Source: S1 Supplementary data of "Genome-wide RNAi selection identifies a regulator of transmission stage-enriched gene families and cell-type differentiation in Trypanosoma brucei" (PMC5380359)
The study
The authors look for genes that control stage-specific gene expression in T. brucei, the parasite of African sleeping sickness. They test one of them, REG9.1, by RNAi and overexpression in bloodstream forms, and by RNAi in procyclic forms (the tsetse midgut stage).

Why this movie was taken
It is the uninduced control (no doxycycline, so RNAi not switched on) of a pair; the partner film shows the same line with RNAi induced. The cells are AnTat1.1 90:13 REG9.1 RNAi parasites, differentiated from bloodstream to procyclic forms and grown in SDM79 medium with GlcNAc at 27°C. The text notes that the RNAi is somewhat leaky in uninduced cells. Single panel, transmitted light, no fluorescent marker; many live parasites in one field. 325 frames, 640 by 480 pixels; no clock or scale bar is visible in the frames seen, and frame interval and magnification are not stated.

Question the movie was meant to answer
How do procyclic cells move, and how are they distributed in the medium, when REG9.1 RNAi is not induced, as a baseline for comparison with induced cells?

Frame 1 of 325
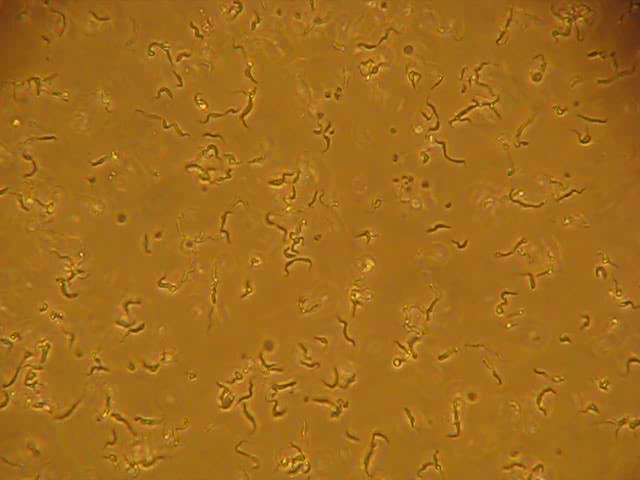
These are procyclic trypanosomes, the tsetse midgut stage, made here by differentiating bloodstream forms, and each cell is built around a single flagellum. A corset of microtubules under the membrane gives the body its slender, tapering shape. The flagellum leaves the pocket near the posterior, runs attached along the body and ends in a free anterior tip. From other work, dynein-driven waves usually travel from tip to base and pull the cell forward flagellum-first as the body twists, while reversed waves make it tumble and reorient.

REG9.1 was selected as a candidate regulator of stage-specific genes, so knocking it down could alter surface, shape or motility. This uninduced culture gives the baseline, though leaky RNAi means REG9.1 may already be slightly reduced.

The parasites are spread through the medium, mostly as single cells, with some small groups that could be attached, dividing or merely overlapping. Their S-shaped, hooked and nearly straight bodies suit flexible cells caught at different phases of beating, and some show a thin extension, probably the free flagellum. A few round, bright bodies may be rounded or dying cells, or parasites seen end-on or out of focus. One still cannot show who is swimming; later frames must test that.

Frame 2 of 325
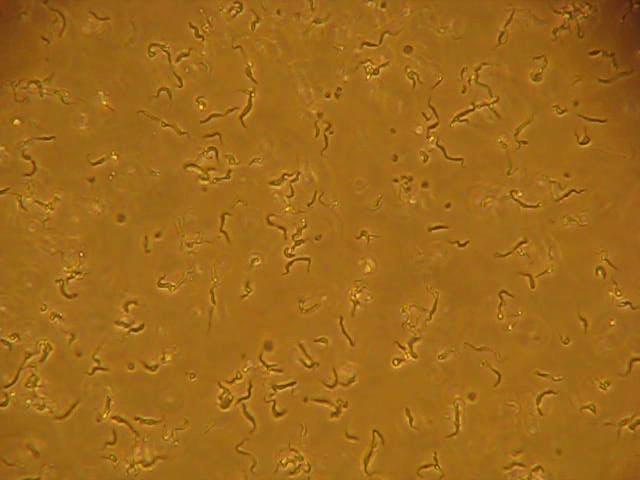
Many parasites are actively bending, so their flagella are beating, but in one frame step most have changed posture much more than position. An arched cell has straightened almost completely, a C-shaped neighbour has opened out with a thin extension, probably its free flagellum, and others have shifted their bends along the body. Because the flagellum is attached along the cell, its dynein-driven waves deform the whole flexible body. At this scale viscosity dominates and there is no coasting, so each bend probably yields only a small step or turn. Two frames cannot give wave direction or, without a known interval, beat rate.

Near these cells, a short dark parasite now appears as a small, bright-edged ring, so at least some round profiles are probably live cells curled or turned end-on. Several small dark round bodies keep their shape and place; these are more likely debris or dead cells. The groups mostly persist, but whether their members are attached remains open.

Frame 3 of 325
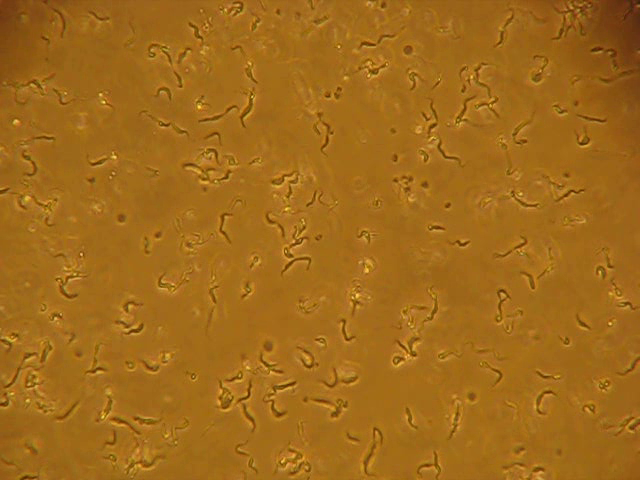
The parasites keep beating, and several now bend mostly at one end. One cell tightens its hook into a closed loop while its opposite end stays put, another keeps its darker body in place as its thin end curls, and a short straight cell gains a bright ring at one tip, probably where it curls or points along the line of sight. In other work, tip-to-base waves start at the slender anterior, which bends more easily than the thicker posterior, so these are probably anterior ends. Elsewhere a curved cell straightens and a straight one kinks. Most bodies still shift little, so net swimming remains unproven.

A branched group in the upper part of the field now resolves into two separate bent profiles, which favours crossing or loose contact over firm attachment there. The radiating cluster nearby stays together, so its members could be adhering or entangled.

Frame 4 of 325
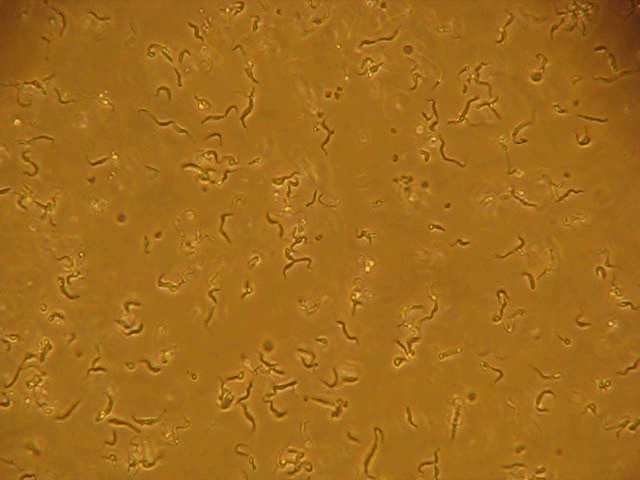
The parasites are driving their own bending: inert-looking round bodies hold the same positions across the field, so flow cannot explain the changes in the cells. A C-shaped cell in the lower left becomes S-shaped as one end uncurls, adding a second, opposite bend. A J-shaped cell near mid-field does the same, while a straighter one to the right kinks. Two bends in one body fit a wave spread along the attached flagellum, although its direction is still unclear.

Near the lower left, a cell keeps its thick body in place while a thin tip appears at one end, probably the free flagellum swinging into focus. Elsewhere a faint, curved cell becomes a short, bright-edged rod, most likely by twisting or tilting rather than shortening, since the microtubule corset keeps body length nearly fixed.

The radiating cluster persists although its arms have rearranged, so its members probably beat while adhering or entangled. Net displacement remains small.

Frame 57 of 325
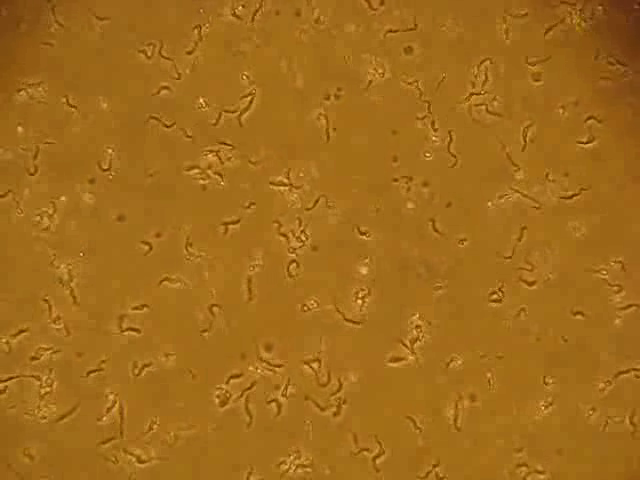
Over these 53 frames the parasites keep beating, yet almost all in-focus cells end up close to where they began, so much of their flagellar work is being spent locally. The round inert bodies have not moved, which rules out flow or stage drift. Against them, an arched cell and several neighbours on the upper left and a straight cell on the lower left remain within roughly a body length. Taking the isolated cells of the first frame together, nearly every site stays occupied throughout, whereas randomly chosen spots are occupied about half as often.

Recent beats are still strong: below the central group, one hooked cell curls into a loop. Frequent reorientation, reversed waves or weak adhesion could each explain the low net travel. The bright-edged rod right of centre has not left either: it shrinks to a ring, probably as it turns end-on, then arches again at the same site. A bent cell just above the lower-right tangle fades in place by about frame 36, which looks more like leaving the focal plane than swimming away.

The radiating cluster and several central groups persist with rearranged members, favouring adhesion, entanglement or unfinished division over chance crossing. Most cells remain dispersed, with no wholesale clumping. Compression now obscures thin flagella, so their apparent loss means little.

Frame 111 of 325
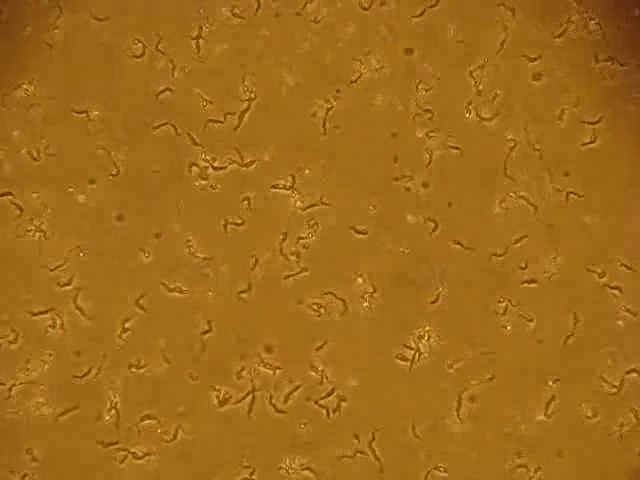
The culture as a whole stays dispersed and beating, but one cluster below and to the right of mid-field is changing. It held a lens-shaped body, a slender one and a bent partner beside a bright tangle. From about frame 104 these spread: the lens resolves into two edges and slender bodies swing out downward, so the cluster now fans from the tangle and shifts its angles while staying in place. No cell is seen swimming in, so the fan probably comes from members already there, tethered near one end or turning into focus, rather than from recruitment. Incomplete division is another possible source of pairs; in other work, late procyclic daughters stay linked by a thin bridge from the posterior end of one to the side of the other (PMC4159584), but no such link can be resolved here.

Other associations loosen: the central group is more spread out, and the looped cell below it has opened step by step into a nearly straight rod at the same site. A U-shaped cell farther down keeps its place until about frame 92, then bunches into a knotted outline there, so it has changed posture or focus rather than departed. Contacts form and break without culture-wide clumping, and no in-focus cell is seen to travel steadily across the field.

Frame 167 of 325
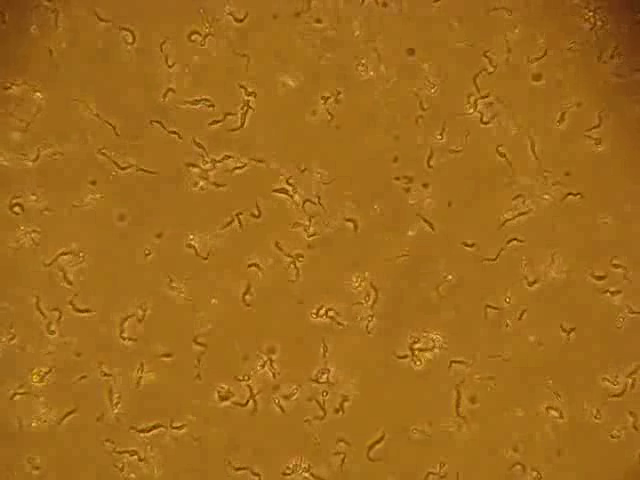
The parasites remain motile and dispersed, and their contacts are still being rearranged rather than building into general clumping. The cluster below and to the right of mid-field lost its fan within about ten frames of opening it, and it is now a compact, looped tangle with one clear arm. Its members curled inward or turned out of focus, with none seen to swim off, so the fan was a brief posture of a standing group, not the start of steady recruitment.

Flagellar beating still bends the bodies strongly. Left of centre, a cell opens from a narrow hook into a shallow arch in the last few frames, while a curved cell to the right straightens. Both stay almost in place, as do the inert round bodies, so beating again gives little net travel.

Right of mid-field, a long outline that sometimes looks like two bodies end to end and sometimes like one continuous body has been switching between the two as it bends since before this interval. It is long but within the range of single cells here, so it may be one long cell whose middle dips out of focus, or two cells stuck end to end. In other work, late procyclic daughters join posterior end to side (PMC4159584), which fits an end-to-end line poorly; no separation is visible.

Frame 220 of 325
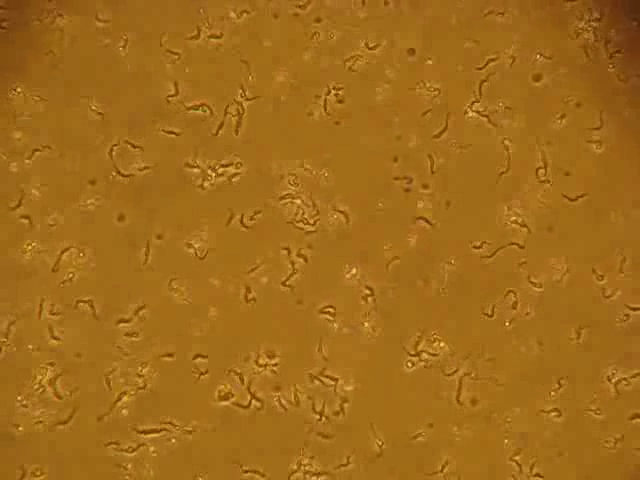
The parasites are still beating and still dispersed, but some local groups have tightened. The central group, loosened earlier into separate bent cells, is now a compact nest of curved, partly parallel bodies, and a spread-out group to its upper left has also drawn closer. The tangle below and to the right of mid-field persists, with its arms rearranged. Cells beating in place could become entangled or adhere through their surfaces, but since the fan came and went, this tightening may also reverse.

To the right of the central nest, a short cell goes from hooked, to flat, to arched the opposite way over the last few beats, with almost no travel. Below the nest, a long cell keeps one end in place while its other end swings, as if tethered.

The long, apparently end-to-end outline right of mid-field still bends as one. That weakens chance alignment and leaves two adhering cells or a single long cell, with late division a poorer fit because procyclic daughters do not line up end to end; again no separation is visible.

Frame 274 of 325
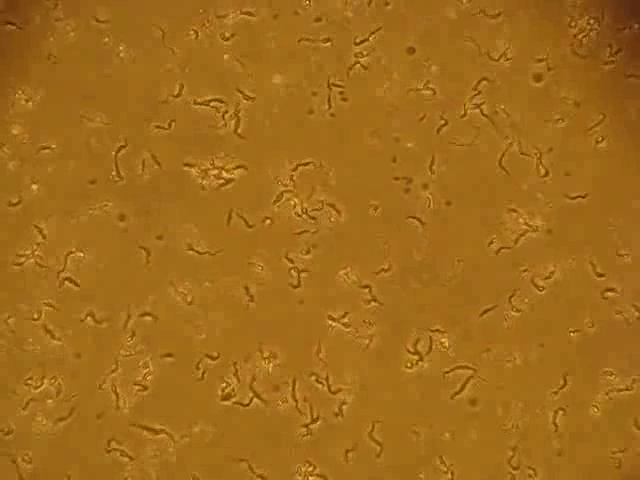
The parasites are still beating and dispersed, and the tightening of the central nest has largely reversed. Its bodies now lie along a loose, open arc, although a few still cross at its middle, while a looped group to its upper left has also opened, leaving one upright cell and shorter neighbours. This favours entanglement or weak, reversible adhesion over progressive clumping. The radiating cluster and the tangle below and to the right of mid-field persist, so some contacts are more durable.

Beside that tangle, an arched cell and a straighter one now meet at an angle, and over the last beats their contact seems to loosen as both flex. A thin extension lies near the meeting point. It could be the free flagellum of one of them, but a faint, out-of-focus body beats just to the right in line with it, so it may belong to a third cell, and the joined ends cannot be named.

Right of mid-field, the long outline has not broken: it bends into a zigzag and a neighbouring group has closed on its far end. It still shows no separation, so nothing here indicates division. Nearby, a small cell goes from C-shaped to flat to kinked almost in place, again beating with little net travel.

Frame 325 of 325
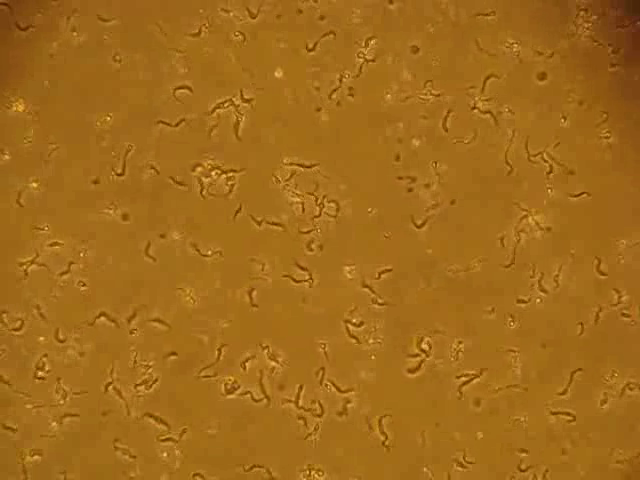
By the end of the film, the uninduced parasites are still flexible, beating and spread through the medium, with no culture-wide clumping. Just left of the dense cluster in the upper left part of the field, a cell bends into a hook and straightens over the last beats, while another above it folds from nearly straight into a shallow V; both barely travel. Inert bodies share only a slight common shift in the last few frames, so flagellar waves, not flow, drive these shapes.

That cluster keeps its place, but some arms now hang below it and curve toward each other. Such lasting contact between mobile arms suggests adhesion or entanglement, while the central nest remains loose. The pair beside the lower-right tangle still meets at an angle, so its apparent loosening was probably just flexing; no separation shows it to be dividing.

The baseline is therefore vigorous but local beating, with small, changeable contacts: nearly every isolated in-focus cell still has a cell at its site, and none is seen to swim steadily across the field. Faint swimmers outside the focal plane could be missed, and leaky RNAi may already affect these cells.

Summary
Procyclic trypanosomes swim by bending. Dynein-driven waves along the attached flagellum deform the flexible, microtubule-braced body, and where viscosity dominates each bend buys only a small step or turn. Times are frame numbers, as the interval is unknown. From frames 1 to 4, parasites hook, straighten and form S-shapes while inert round bodies stay still, so the cells themselves drive the motion. They do so largely in place: in each stretch of about 54 frames, 96 to 100% of sites holding an isolated cell stay occupied almost continuously, against about half of random spots, and several cells can be followed through the whole film within about a body length. At the kymograph site, one cell stays from frame 1 to at least 140 while it pivots.

Contacts are rearranged without spreading. The lower-right tangle fans out at about 104 to 112 and has closed by 120; the central nest tightens by 220 and largely loosens by 274. At 325 parasites are still beating and dispersed, with a few lasting clusters. No division was seen to completion.

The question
The movie answers this partly. Distribution is clear: uninduced parasites remain spread through the medium, mostly singly, with small groups and no culture-wide clumping (frames 1, 111, 220, 325). The type of movement is also clear for cells in focus: vigorous bending and turning with little net travel, and no cell seen to swim steadily across the field. Swimming speed, beat rate and wave direction cannot be given without a time interval, scale or resolved flagella, and faint or out-of-focus swimmers may have been missed. Against the induced film, this field has far fewer immobile round bodies (about 27 against 117) and keeps much less of its pattern over 200 frames (correlation 0.06 against 0.50), if the frame intervals match. With fixed objects left out, frame-to-frame change is similar, so much of the difference is immobile material. Leaky RNAi means this is not strictly wild type, and one film of each condition cannot establish the cause.

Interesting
1. Cells beat hard but stay local. Weak attachment to the glass or frequent wave reversal could explain this; in other work T. brucei usually swims persistently, with occasional tumbles (PMC9536576). I am fairly sure of the behaviour, unsure of the cause. High-speed imaging of a labelled flagellum on adhesive and non-adhesive surfaces would separate them.

2. Small clusters keep their sites while their mobile members rearrange (lower-right tangle, frames 1 to 325). They may be entangled, adherent or incompletely divided. Persistence is fairly certain, unchanged membership is not. Late procyclic daughters are linked posterior end to side (PMC4159584), a geometry not resolved in any group here. Mixing two differently labelled lines would help: mixed clusters would mean adhesion or entanglement, while single-label clusters with abnormal nucleus and kinetoplast counts would favour failed division.

3. At the kymograph site, the abrupt shifts near frames 30 to 37 and 75 to 98 come from one cell turning: it swings from across the line to along it, shows as a smaller, fainter profile from about 38 to 75, probably tilted or end-on, folds, and lies flat again by about 95. A neighbour then comes to lie against its end by about 150. This looks like pivoting about a fixed point, so one end may be tethered. My confidence is moderate for the turning, low for the tether; tracking many cells with tip and base markers would test it.

